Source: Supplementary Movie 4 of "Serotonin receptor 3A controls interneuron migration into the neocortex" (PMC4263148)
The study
The authors ask whether the ionotropic serotonin receptor 5-HT3A acts on interneurons migrating into the developing mouse cortex, comparing cells from the caudal (CGE) and medial (MGE) ganglionic eminences.

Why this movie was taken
It follows one growth cone (G.C.), the tip of the leading process, of an MGE-derived interneuron (mIN) in the cortical plate. An E14.5 Htr3a-GFP brain slice was electroporated in the MGE with a tdTomato plasmid and cultured for 3 days. The tdTomato label, shown in white, fills the cell. Confocal stacks (10 µm thick) were taken every 2 min under ACSF superfusion. A standard session is 14 min baseline, 14 min of the 5-HT3A agonist mCPBG (100 µM), then two 14 min washes. Red arrows mark agonist exposure; the green arrowhead in the first frame is not explained. The last frame is a summary drawing of the path and example outlines: baseline white, agonist red, wash 1 green, wash 2 cyan. Scale bar 5 µm.

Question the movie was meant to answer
How do the size and forward movement of this growth cone compare before, during and after agonist exposure?

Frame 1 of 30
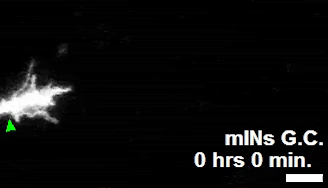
The growth cone at the tip of this MGE-derived interneuron's leading process is already spread and exploring the cortical plate before any drug arrives. Its broad, tdTomato-filled core carries several protrusions: a forward spike, an oblique one on one flank and thin filopodia-like extensions up to about 4 µm long on the other. The trailing shaft and soma lie outside the field, so we can follow the tip but not nuclear movement.

In migrating interneurons generally, actin polymerization pushes out such protrusions, adhesion and actomyosin traction convert some into advance, and microtubules consolidate the chosen direction. The leading process samples guidance cues, and the nucleus follows in separate jumps. Because tdTomato fills the cytoplasm, it reports shape rather than actin, calcium or receptor activity.

The experiment will ask whether mCPBG alters this machinery. 5-HT3A is a serotonin-gated cation channel; opening it depolarizes cells and can raise calcium, which could change protrusion and traction. In other work, the receptor is enriched in CGE-derived interneurons and largely absent from MGE-derived ones, so this cell probably tests how specific any response is. The frame does not show whether it expresses the receptor. One time point shows an elaborate shape, but not yet whether the cone is advancing.

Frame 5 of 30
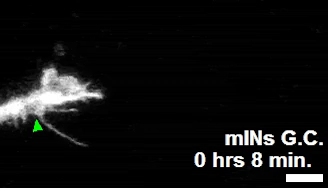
The growth cone is advancing by trial and error, with no drug present: its tip gains roughly 4 µm in 8 min, but not steadily. It first loses the long filopodia on one flank and narrows, then sends a thin spike forward that is gone by 6 min, when the cone has widened into a blunt palm. By 8 min a dense, tdTomato-filled core reaches well forward, flanked by a dimmer, thinner veil. The core's advance shows that the cone itself is moving, beyond the extension of a filopodium.

Probably, Arp2/3-built actin networks spread the veil, bundled actin drives the spikes, and microtubules enter the favoured axis and thicken it. On the opposite flank a filopodium lengthens from about 3.5 to 7 µm within 2 min, if it is the same one, a rate consistent with actin polymerization. Such large baseline changes in shape mean that any mCPBG effect must be judged over several frames.

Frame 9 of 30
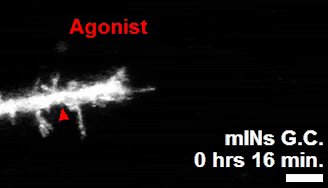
The growth cone turns ground it has explored into leading process and rebuilds its cone further ahead, and it is still advancing at the first mCPBG time point. Its broad side veil thins by 10 min as the tip forks, and by 14 min the same stretch is a dense, narrow shaft ending in a small flared foot. Probably, actin in the veil disassembles while microtubules bundle into the chosen axis. The tip gains nearly 2 µm in the first 2 min, then slows. Its thick front covers about 4 µm over the whole 8 min, close to the earlier pace.

The new shaft has not gone quiet behind the tip: short side filopodia come and go, and at 14 min a long thin one, with at least 5.5 µm of it in view, reaches in from further back. Long side probes therefore form without agonist.

At 16 min, after at most 2 min of agonist, the flared front is intact and carries a new forward filopodium about 3.5 µm long. The cone shows no immediate collapse or retraction, but that spike lies within the baseline range, so one frame cannot show stimulation or rule out a delayed effect.

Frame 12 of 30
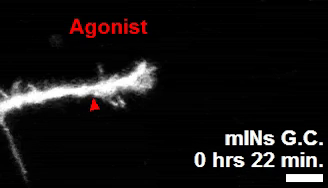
The growth cone keeps moving under mCPBG by the same probe-and-consolidate cycle it used before the drug. The forward spike is gone at 18 min, replaced by a two-pronged front; by 20 min the cone has splayed a fan of filopodia while its dense core has hardly moved. By 22 min the fan has become a compact palm about where the 16 min spike ended. The broad front has gained about 4 µm in 6 min, no slower than baseline, mostly in the last step. Behind it the shaft narrows and smooths, probably as actin protrusions are withdrawn and microtubules bundle.

Further back, a thin side filopodium nearly 10 µm long appears at 22 min. It may have grown quickly or swung into the imaged depth.

After up to 8 min of agonist, the cone shows neither sustained shrinkage nor arrest. That fits an MGE-derived cell with little 5-HT3A, though nothing here confirms receptor absence or drug action in this slice.

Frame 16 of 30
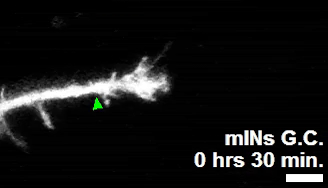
The growth cone stalls during the last minutes of mCPBG, widens where it stands, then lunges forward as washing begins. Its blunt front drops back by 1.5 to 2 µm at 24 min and only about regains its 22 min position by 28 min. Meanwhile the thin protrusions on one flank fill in to a broad web, probably as branched actin spreads between filopodia. By 30 min that web has shrunk to a nub, the shaft behind has narrowed and a flared cone sits about 2.5 µm further on.

The earlier reading of no arrest therefore holds only for the first 8 min of agonist. The cone does not collapse, though, and it made a similar burst after a pause at 20 to 22 min with the drug present. The new advance could be relief from mCPBG or simply the next cycle; after at most 2 min of washing, drug probably remains in the slice.

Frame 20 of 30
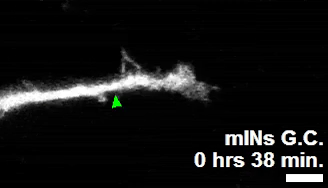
The growth cone sustains its advance into the wash, again in steps: the broad front gains roughly 5 µm in 8 min, about the pace it kept in the first 8 min of baseline. It pushes about 2.5 µm by 32 min, then holds. At 36 min its core compacts while a forward spike reaches about 3 µm beyond the held position, and by 38 min a broad, dim palm fills most of that ground. Probably the spike's actin bundle adheres and guides the spreading veil, with microtubules following. Unlike the early baseline spike, this one led to lasting advance.

Behind it, the old cone narrows into shaft. The long side filopodia shorten and vanish, while new flank filopodia bend or touch into a brief loop on one side, then a tent on the other.

With the burst at 30 min, this is about 7 µm in 10 min, after no net gain late in mCPBG. That keeps a reversible slowing possible, but washout and the cone's own rhythm remain inseparable in one cell.

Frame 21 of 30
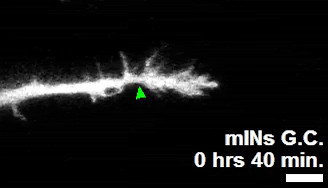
The growth cone fills in the ground its palm had just explored. Its furthest reach gains almost nothing in 2 min, but the dim, lobed palm of 38 min becomes a denser fan with several short fingers, and its dense front moves up by about 1.5 to 2 µm into the place where the spike had been. The cone probably bundles some of its actin veil into filopodia while cytoplasm, perhaps with microtubules, enters behind them: consolidation rather than arrest. Part of the gain in density could be the fan coming into sharper focus.

On one flank the tent has come apart into two separate filopodia, roughly 3 and 4.5 µm long, if these are the same strands. On the other, a thin strand encloses a small loop against the shaft, and a kinked filopodium about 2.5 µm long appears further back, so the new shaft still makes protrusions.

The cone reaches out first and fills later, so its furthest reach and its body advance at different moments. Progress over one 2 min step therefore depends on which of the two is followed, and this interval says little about mCPBG.

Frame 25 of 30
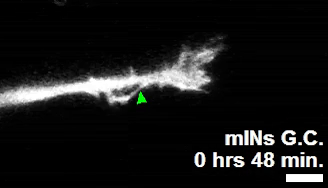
The growth cone gives up some ground, then splits to test two headings. It falls back about 2.5 µm and becomes blunt by 42 min, so not all the filling seen at 40 min was kept. At 44 min a dim palm fans to one side of the denser core, and a filopodium about 6 µm long probes ahead, then is gone. By 46 min one broad lobe has shot out obliquely by about 5.5 µm in 2 min, while a denser prong keeps the old heading; both have shortened 2 min later, leaving a two-lobed cone. Actin probably spreads each lobe, with microtubules still favouring the old axis. In migrating interneurons generally, one leading-process branch retracts as another stabilizes and sets the direction (reviewed in PMC4396449), but no choice is visible yet.

Behind the cone, a side filopodium lengthens, forks and bends back to the shaft, perhaps touching it.

Despite the fast lobe, at 48 min the two headings lie only about 1 µm either side of the 40 min front. A stretch without net gain, extending into the second wash, weakens the link between mCPBG and the earlier pause, though lasting drug effects or declining slice health remain possible.

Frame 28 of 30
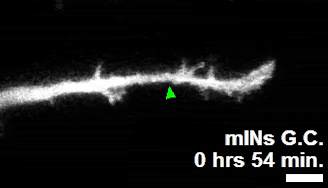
The growth cone ends its two-way search by withdrawing the oblique lobe and extending the prong on the old heading, as its denser core suggested. The lobe shrinks at 50 min and is essentially gone by 52 min, while the prong fills, tapers and gains about 1.5 µm per frame. Microtubules and cytoplasm probably entered this prong while actin in the losing lobe disassembled.

By 54 min the tip has surged 6 to 7 µm in 2 min, the largest step so far, curving back toward the abandoned lobe's side. The cone is now a slim, bent club, with the former palm drawn into narrow shaft. Short filopodia remain near the lost lobe, and the side loop further back opens into a hook, then a stubby tuft.

Such vigour late in the second wash argues against failing slice health or lasting inhibition. It also shows that stall and burst can alternate without agonist, so the pause under mCPBG needs no drug effect. Part of the surge could be a tip entering the imaged depth.

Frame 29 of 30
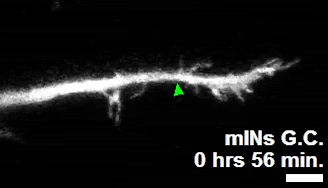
The growth cone turns its slim club back into a spread, exploring cone, keeping its new heading without fully consolidating the last surge. The broad club tip of 54 min thins into a fork, whose longer prong reaches about 3.5 µm beyond the old tip. The thick body now ends about 2 to 3 µm short of where it did, so much of the surge was provisional (or part of the tip left the imaged depth). On the outer side of the bend, a dim veil carries several fingers about 2 µm long. Actin bundles probably drive the fork and fingers while cytoplasm, and perhaps microtubules, pool behind them.

Further back, the stubby tuft becomes a narrow, two-stranded protrusion roughly 4.5 µm long, and a thin new strand appears beside it, so the consolidated shaft still responds locally.

At the end of the second wash the cone remains complex and motile. It widens and narrows without agonist as readily as with it, giving no clear sign of a lasting mCPBG effect.

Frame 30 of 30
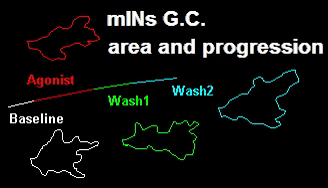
The authors' summary shows this growth cone progressing through every phase without collapsing under mCPBG; no new time point is added. On the traced path, the agonist segment is the longest, about 8 µm, against 3.5 µm in baseline and 5 to 6 µm in each wash. The path matches the moving arrowheads at the cone's base, so it follows where shaft gives way to cone, not the tip. About half of the agonist segment comes from one step between 14 and 16 min, at drug onset, and the base makes no net gain from 22 to 28 min. The long segment therefore shows neither acceleration nor the absence of the late-agonist pause.

The example outlines keep lobes and finger-like extensions in all phases. They enclose about 30 µm² in baseline, 29 in agonist, 33 in wash 1 and 44 in wash 2. The largest has two lobes and best matches the split cone at 48 min, so its size probably reflects branching. One outline per phase cannot capture a cone that reshapes every 2 min. In the authors' companion movie of an Htr3a-GFP+ cell, the outlines grow from about 29 to 37, 69 and 95 µm², mostly after the agonist is gone; this cell shows no comparable rise.

Actin and adhesion probably kept cycling largely undisturbed by the agonist, as expected if this MGE-derived cell has little 5-HT3A; in adult hippocampus, Htr3a is high in CGE-derived and low in MGE-derived interneurons (PMC6895756). Receptor absence here still needs expression data.

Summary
The growth cone explores the cortical plate by repeatedly sending out filopodia and veils, keeping some, and turning the ground behind it into leading-process shaft. Actin probably drives the protrusions and microtubules stabilize the chosen axis, but tdTomato shows only shape. The cone begins broad and spiky, advances in baseline (0–14 min), and keeps its front when mCPBG arrives at 16 min. It gains about 4 µm by 22 min, then drops back, widens and makes no further net gain by 28 min. Advance resumes at 30 min and continues to 38 min; at 40 min the dense front fills the explored ground. The cone falls back at 42 min, splits into two lobes by 46 min and has no net gain at 48 min. It withdraws the oblique lobe by 52 min, extends the other, surges at 54 min and spreads again at 56 min, although its thick body falls back. Overall, the tip travels about 30 µm in 56 min, roughly 0.5 µm/min, through alternating pauses and bursts. The soma is out of view, so cell migration was not seen.

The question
This movie answers partly. The cone moves forward before, during and after mCPBG, without collapse. How the phases rank depends on the point followed. The tip gains about 6.5 µm in baseline (0–14 min), 4 µm from there to the end of agonist (28 min), 6.5 µm in wash 1 (to 42 min) and 12 µm in wash 2 (to 56 min). The authors' path follows the cone's base and gives agonist the longest segment, about 8 µm, but half of that is one step between 14 and 16 min. Neither shows a clear drug effect, and the late-agonist pause (22–28 min) has a drug-free parallel (40–48 min).

Size shows no sustained growth: the area ahead of the base marker averages about 40, 31, 37 and 38 µm² in the four phases, with swings inside a phase as large as the differences between them. The authors' outlines give 30, 29, 33 and 44 µm², the last probably from the two-lobed cone at 48 min. In their companion movie, the outlines of an Htr3a-GFP+ cell more than triple, mostly during the washes. The lack of such a rise here fits a cell with little 5-HT3A, but one cell of each kind cannot exclude a modest effect or prove receptor absence.

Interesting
First, the denser of two competing prongs (46–48 min) survived, although the dimmer lobe had shot out about 5.5 µm in 2 min. Early entry of cytoplasm or microtubules may predict the choice; confidence is low to moderate, from one event. Image EB3 comets and LifeAct in many splitting cones, and locally perturb microtubules in one branch.

Second, the shaft stays protrusive after the cone has passed, with or without agonist: a long side filopodium is in view at 14 min, one nearly 10 µm long at 22 min, and hooks, loops and tufts form later. Their presence is fairly certain; a sensing or contact role is speculative, and the long ones may have entered the imaged depth. Test with deeper, faster stacks, labelled neighbours and local cue application.

Third, forward spikes have different fates: an early one vanished by 6 min, whereas the 36 min spike was largely filled by a palm at 38 min. Adhesion may decide which probes become advance. The difference is visible; the cause is a guess. Image tagged adhesion proteins, then block adhesion and measure how often spikes are filled.

